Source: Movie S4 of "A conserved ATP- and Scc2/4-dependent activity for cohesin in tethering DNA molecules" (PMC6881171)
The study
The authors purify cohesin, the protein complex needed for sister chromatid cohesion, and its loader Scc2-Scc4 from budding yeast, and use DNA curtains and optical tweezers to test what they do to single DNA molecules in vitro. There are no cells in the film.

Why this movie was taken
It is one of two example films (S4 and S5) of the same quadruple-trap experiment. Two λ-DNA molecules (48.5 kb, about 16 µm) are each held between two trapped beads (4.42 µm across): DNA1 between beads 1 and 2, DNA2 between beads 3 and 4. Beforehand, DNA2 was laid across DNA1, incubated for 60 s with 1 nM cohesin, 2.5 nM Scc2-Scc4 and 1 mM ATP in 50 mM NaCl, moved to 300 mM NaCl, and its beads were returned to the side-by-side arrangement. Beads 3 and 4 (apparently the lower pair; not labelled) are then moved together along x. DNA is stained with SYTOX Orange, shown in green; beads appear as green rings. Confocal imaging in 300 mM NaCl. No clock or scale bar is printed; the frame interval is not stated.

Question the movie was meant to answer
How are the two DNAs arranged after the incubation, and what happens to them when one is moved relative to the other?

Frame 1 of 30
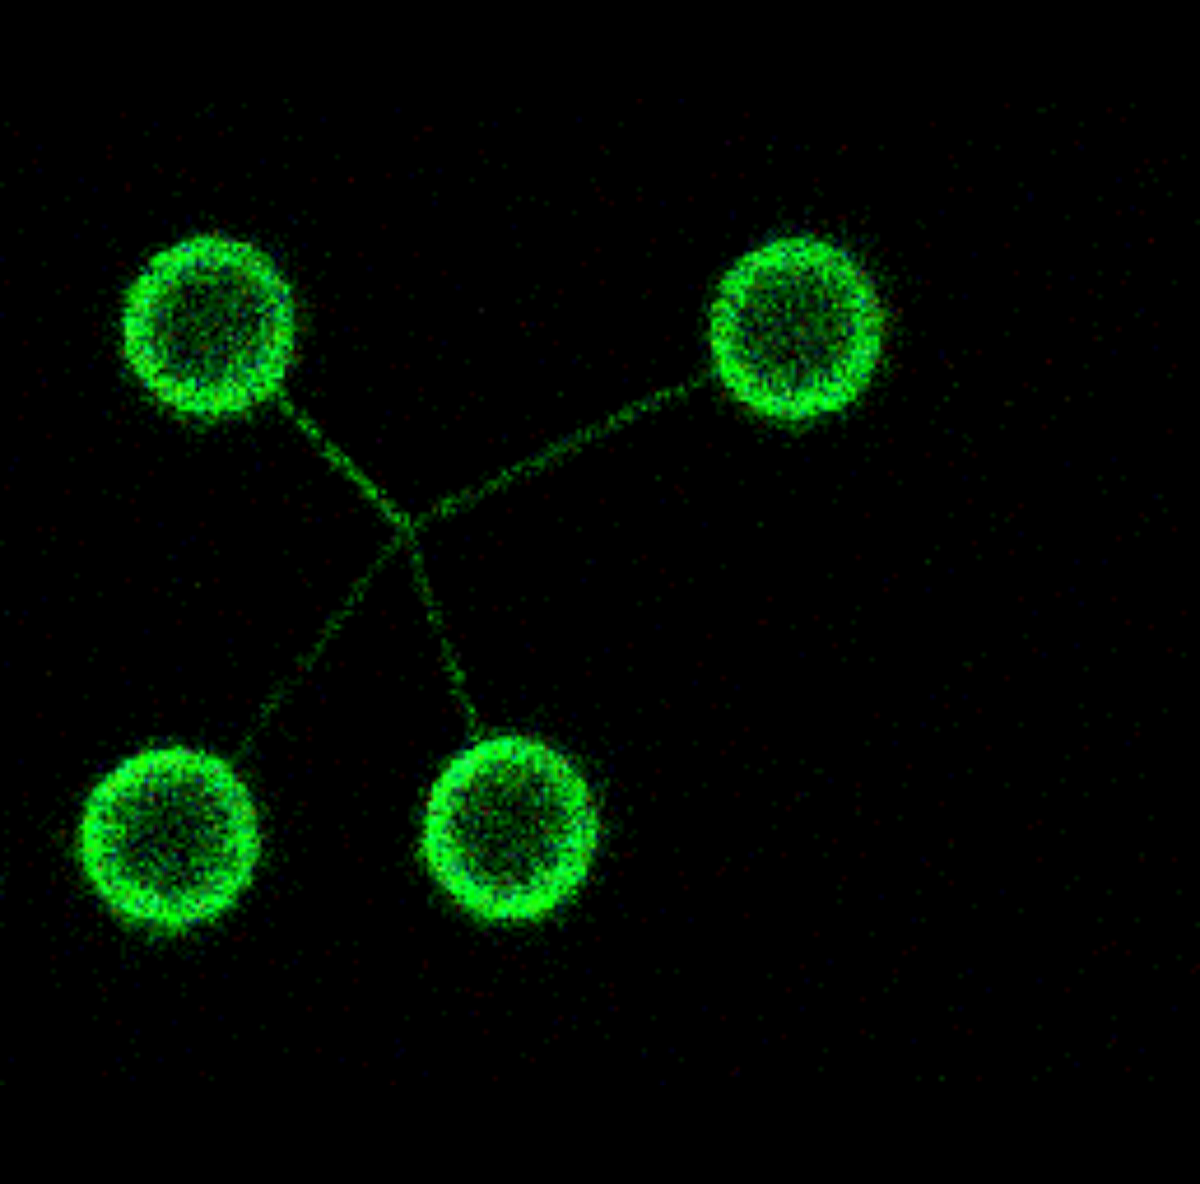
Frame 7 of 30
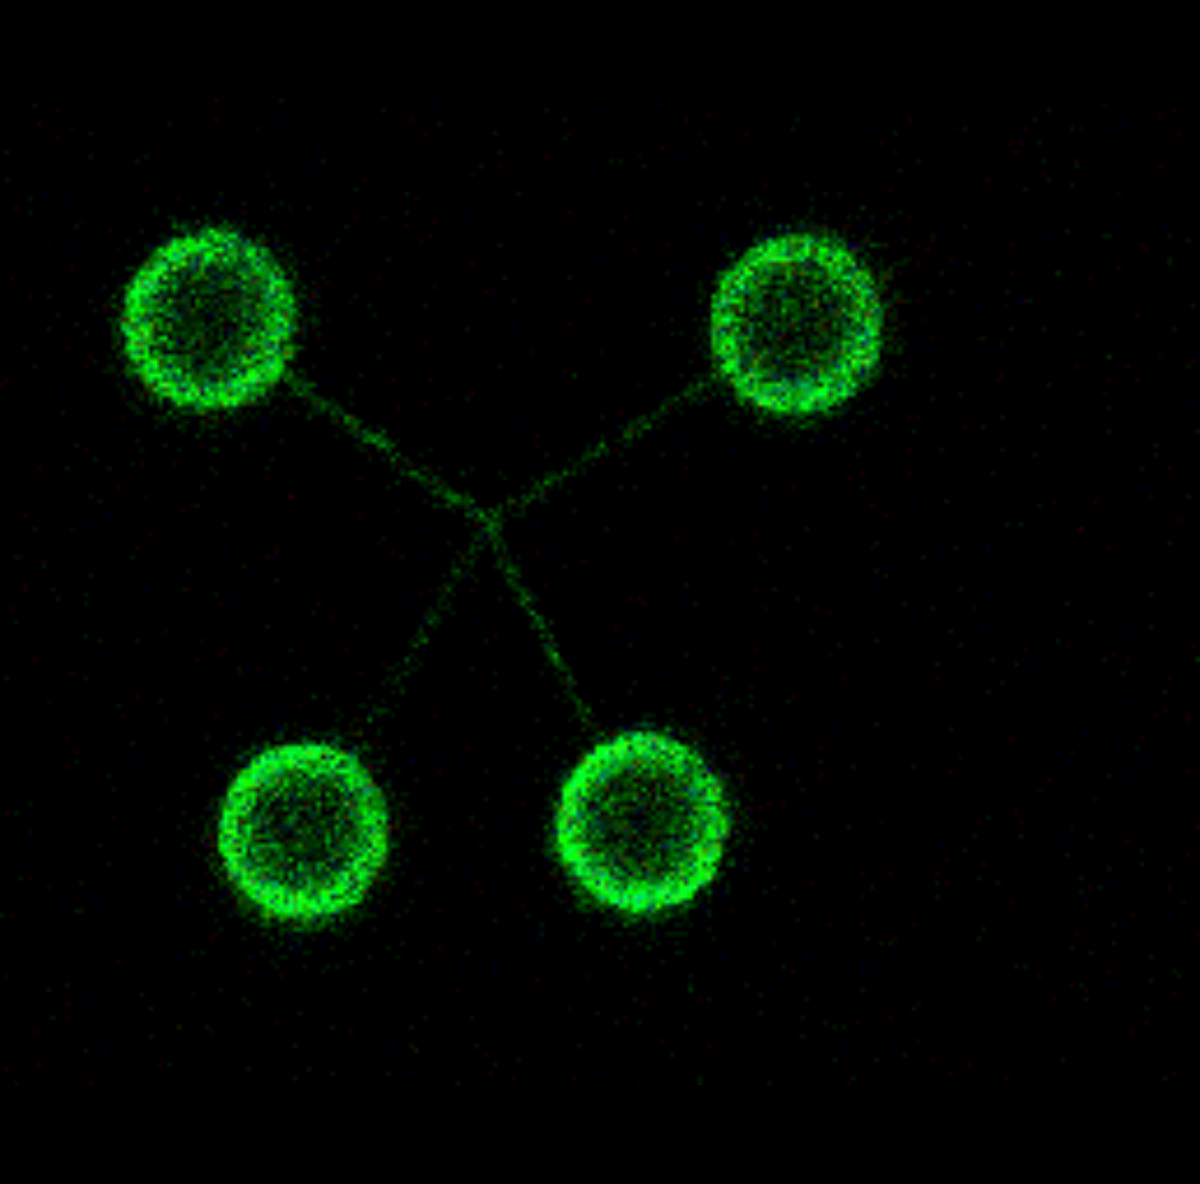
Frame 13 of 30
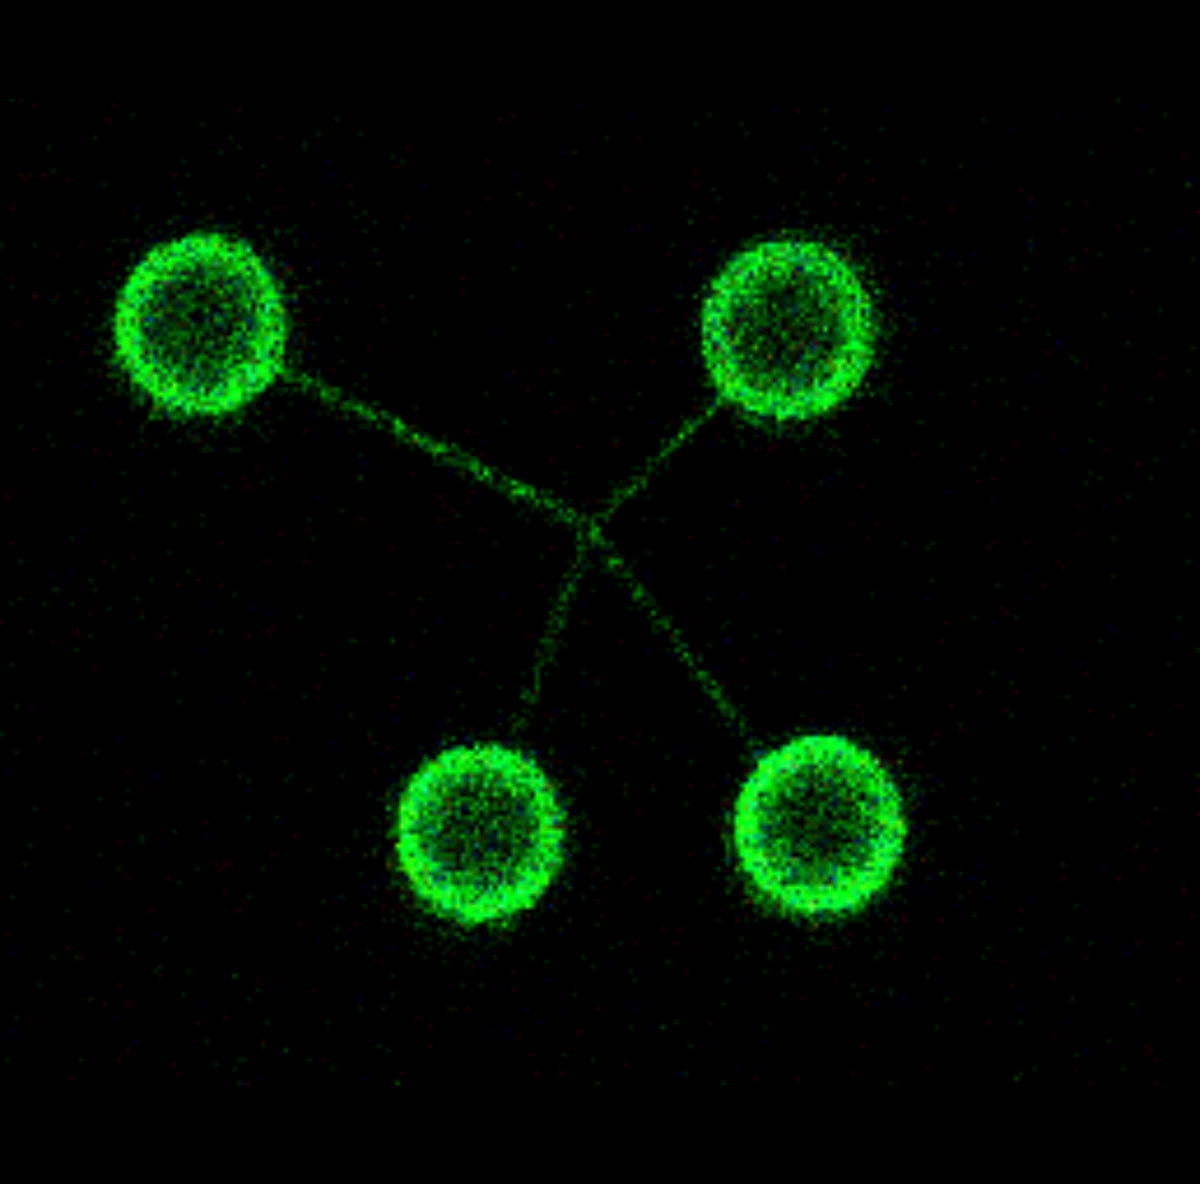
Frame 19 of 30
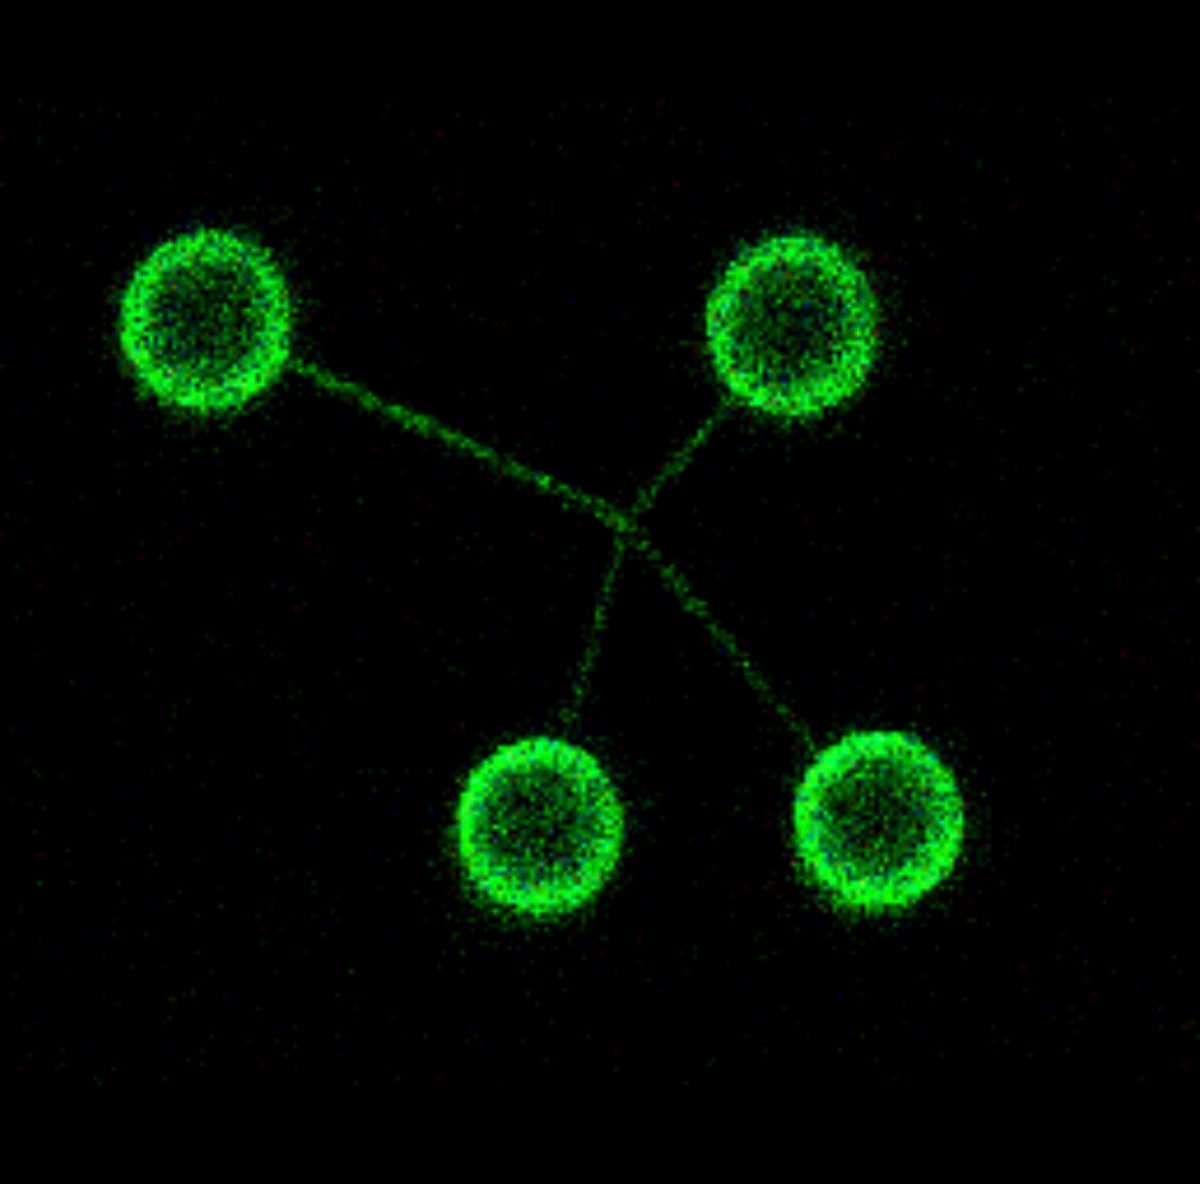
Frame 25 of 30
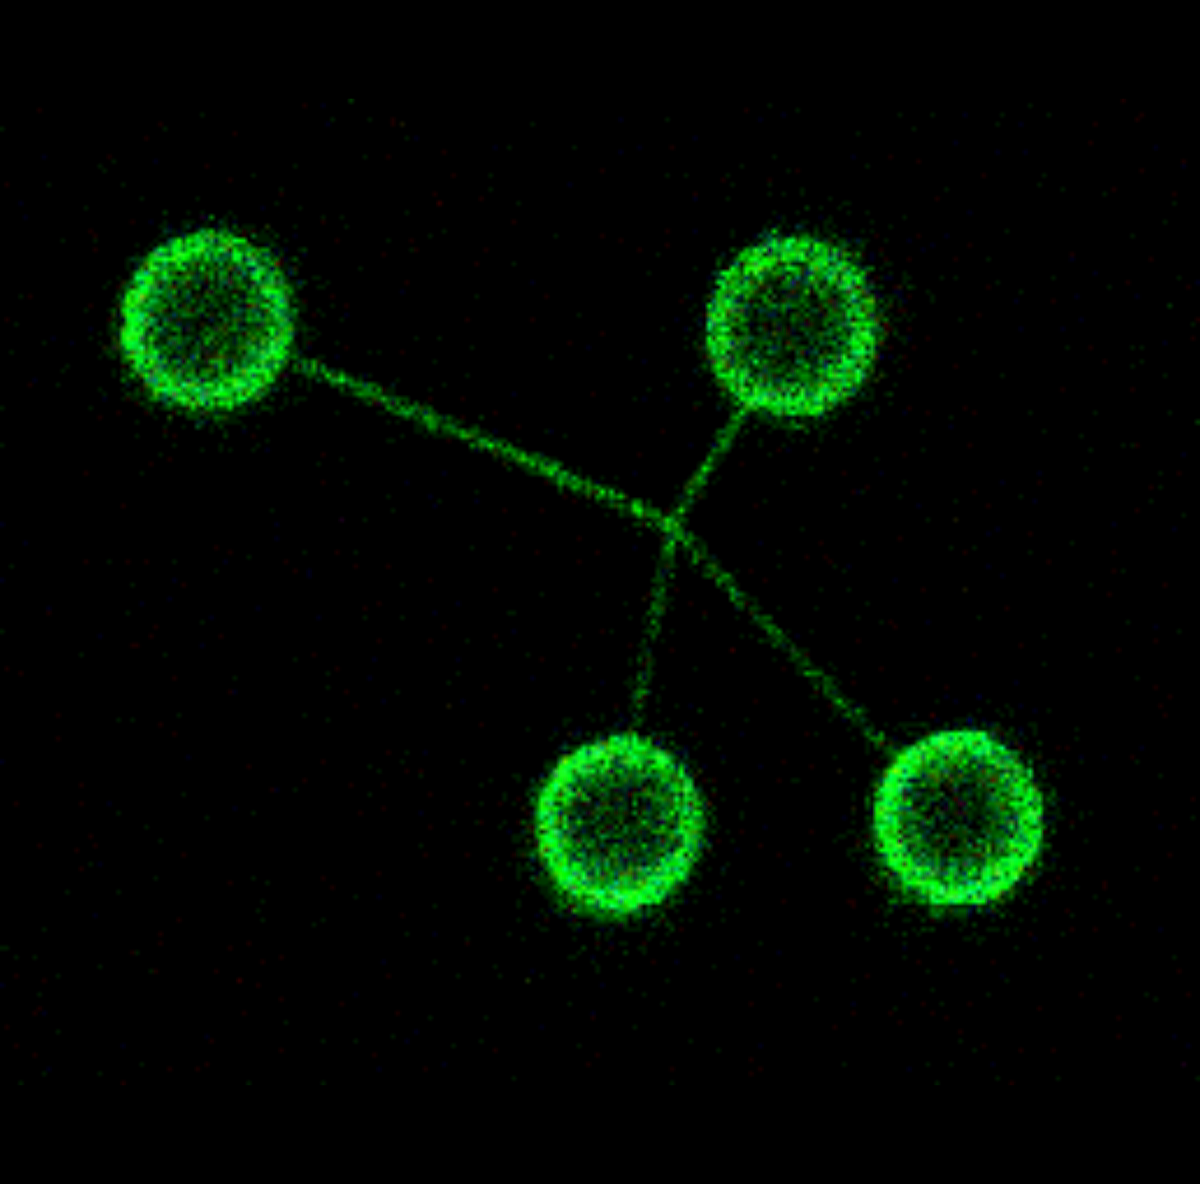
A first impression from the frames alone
The link is mobile on both duplexes at once and holds while about 20 kb of DNA1 and 8 kb of DNA2 pass through. Seen: a single meeting point persists at all five positions. DNA1's left arm grows from about 4.7 to 10.5 µm while its right arm shrinks from about 8.5 to 3.5 µm. DNA2's arms change in the same exchanging way by about 2 µm. No arm goes slack. A link fixed on either DNA is excluded by contour length. Inference: if the bridge is cohesin, neither of its two DNA contacts is a site-specific grip, so holding sisters together and sliding along each are compatible in one assembly. Most sliding assays show mobility on one DNA only. Cohesin is unlabelled, and hooked or interwound DNAs could look the same.

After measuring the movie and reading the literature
A DNA link slides along both linked molecules
In one film, the point where two DNA molecules are joined slides along both of them with little measurable resistance, but without a protein-free control this could be a sliding protein ring or simply two hooked DNAs.

Stated first: the test that would name the link as cohesin, the same four-bead experiment without it, is not in the paper's files. The measured smoothness of sliding did not repeat clearly in the second film.

Two DNA molecules, each held between two beads, meet at one point after incubation with cohesin. The reader noted that this point moves along both DNAs when the lower beads are dragged sideways. In S4 the pixels agree. The film is five rest positions, each repeated six times. DNA1's left arm grows from about 5.6 to 11.9 µm while its right arm shrinks from 9.8 to 4.1 µm. DNA2 exchanges about 2.5 µm between its arms with its total nearly unchanged. That is about 18 kb of DNA1 and 8 kb of DNA2.

Contour length settles this for DNA1 but not, at every scale, for DNA2. Geometry is stronger. A link free on both DNAs predicts all five junctions with an r.m.s. miss of 0.12 µm and nothing fitted. A link locked at its best position on DNA2 misses by 1.64 µm, and on DNA1 by 2.74 µm. The directions of the arms also balance within 0.5° in 5 of 5 images, although opposite imbalances on the two DNAs could cancel.

S5 weighs against a general claim. Only 3 of 6 positions balance, and a link locked on DNA2 fits little worse than a free one (0.99 against 0.73 µm). Clipped beads and dim arms may explain this, or friction may. Mobility on both DNAs is therefore shown for one bridge; sliding on DNA1 is seen in S4, S5 and S6.

The cause is inferred. Naked DNA looped round DNA also slides without detectable friction (PMC3670887), and the same group later built a similar cross from naked DNA (PMC12326010). The source text and fig. S8 differ on the return pass. For a protein bridge, the two-bead controls without ATP or with mutant cohesin did not bridge.

S6 comes near the cut-arm test the reader asked for. One DNA2 end left its bead, yet a free tail stays at the link while the link travels along DNA1 and back; its length could be fitted in 26 of 27 images. A simple frictionless hook should release it. In that bridge DNA2 seems largely retained, which limits the claim that neither contact is a grip. Flow, a knot or several complexes could also explain it.

The paper reports sliding in trans and the hanging half of DNA2. What is added is a measurement of DNA2 exchange in one bridge, with the main rival still open.

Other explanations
1) Hooked or once-braided naked DNA, about 35% for S4. For: the same laboratory later made a four-bead cross from naked DNA by passing bead 3 under and then over DNA1 (PMC12326010), and naked DNA looped round DNA slides without detectable friction (PMC3670887). The return path leaves the topology unclear: the text says bead 3 goes up and over DNA1, fig. S8 draws bead 4 passing bead 2. Against: the stated route keeps DNA2 above DNA1; the S6 tail is not released, though S6 does not exclude a hook in S4.

2) Link fixed on one DNA: poor fit in S4 for either DNA (misses 1.6 and 2.7 µm r.m.s. even at the best position). In S5 fixation on DNA1 fits badly (2.2 µm), but fixation on DNA2 (0.99 µm) is not much worse than free (0.73 µm).

3) Friction with creep to equilibrium between images: open, because the frame interval is unknown. The three unbalanced S5 positions could be friction, or clipped and mirrored beads and dim arms.

4) Repeated frames: real, but the five S4 positions differ.

5) Several cohesins or a knot: untested; about 5% for S4, more likely for S6.

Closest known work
Nearest, opened: PMC6881171 (source): same experiment, reports sliding in trans. Left as new: only the measurement of exchange on DNA2 and the force balance, in one bridge.

PMC12326010 (opened in part): same laboratory, four-bead braids of naked DNA with the same cross shape; human cohesin binds them and blocks TOP2α. I saw no sliding measurement in the parts read.

PMC3670887 (opened in part): naked DNA looped round another slides without detectable friction; no cohesin.

PMC11377297 (opened in part): single yeast cohesins hold two DNAs and rupture near 20 pN; it measures rupture force, and I saw no two-sided sliding in the passages read.

PMC5167347, PMC4929932 (abstracts only): cohesin moves along single DNA in vitro, and is pushed along yeast chromosomes.

Brouwer et al. 2016, XRCC4-XLF 'sliding sleeves' (only as a reference in PMC12326010): by title a mobile bridge of another protein; not read.

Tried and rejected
SYTOX brightness as a tension gauge: in S4 arms of one DNA differ in brightness (1250 against 729) although geometry says their tensions match, so it is not used; in S6 the attached-arm-to-tail brightness ratio also varies widely (about 1.3 to 20). S6 force balance assuming equal DNA1 tensions: tail tension from -0.65 to 1.08, unstable. A first threshold measure of the S6 tail jumped between frames and was replaced by a step fit, which failed in one image. Locked models anchored on the first image exaggerated their misses and, in S5, started from an unbalanced image (there locked DNA1 beat free sliding in frames 1 and 4, locked DNA2 in frame 1); replaced by unanchored best fits. Contour length as proof of DNA2 mobility: rejected as scale-dependent.

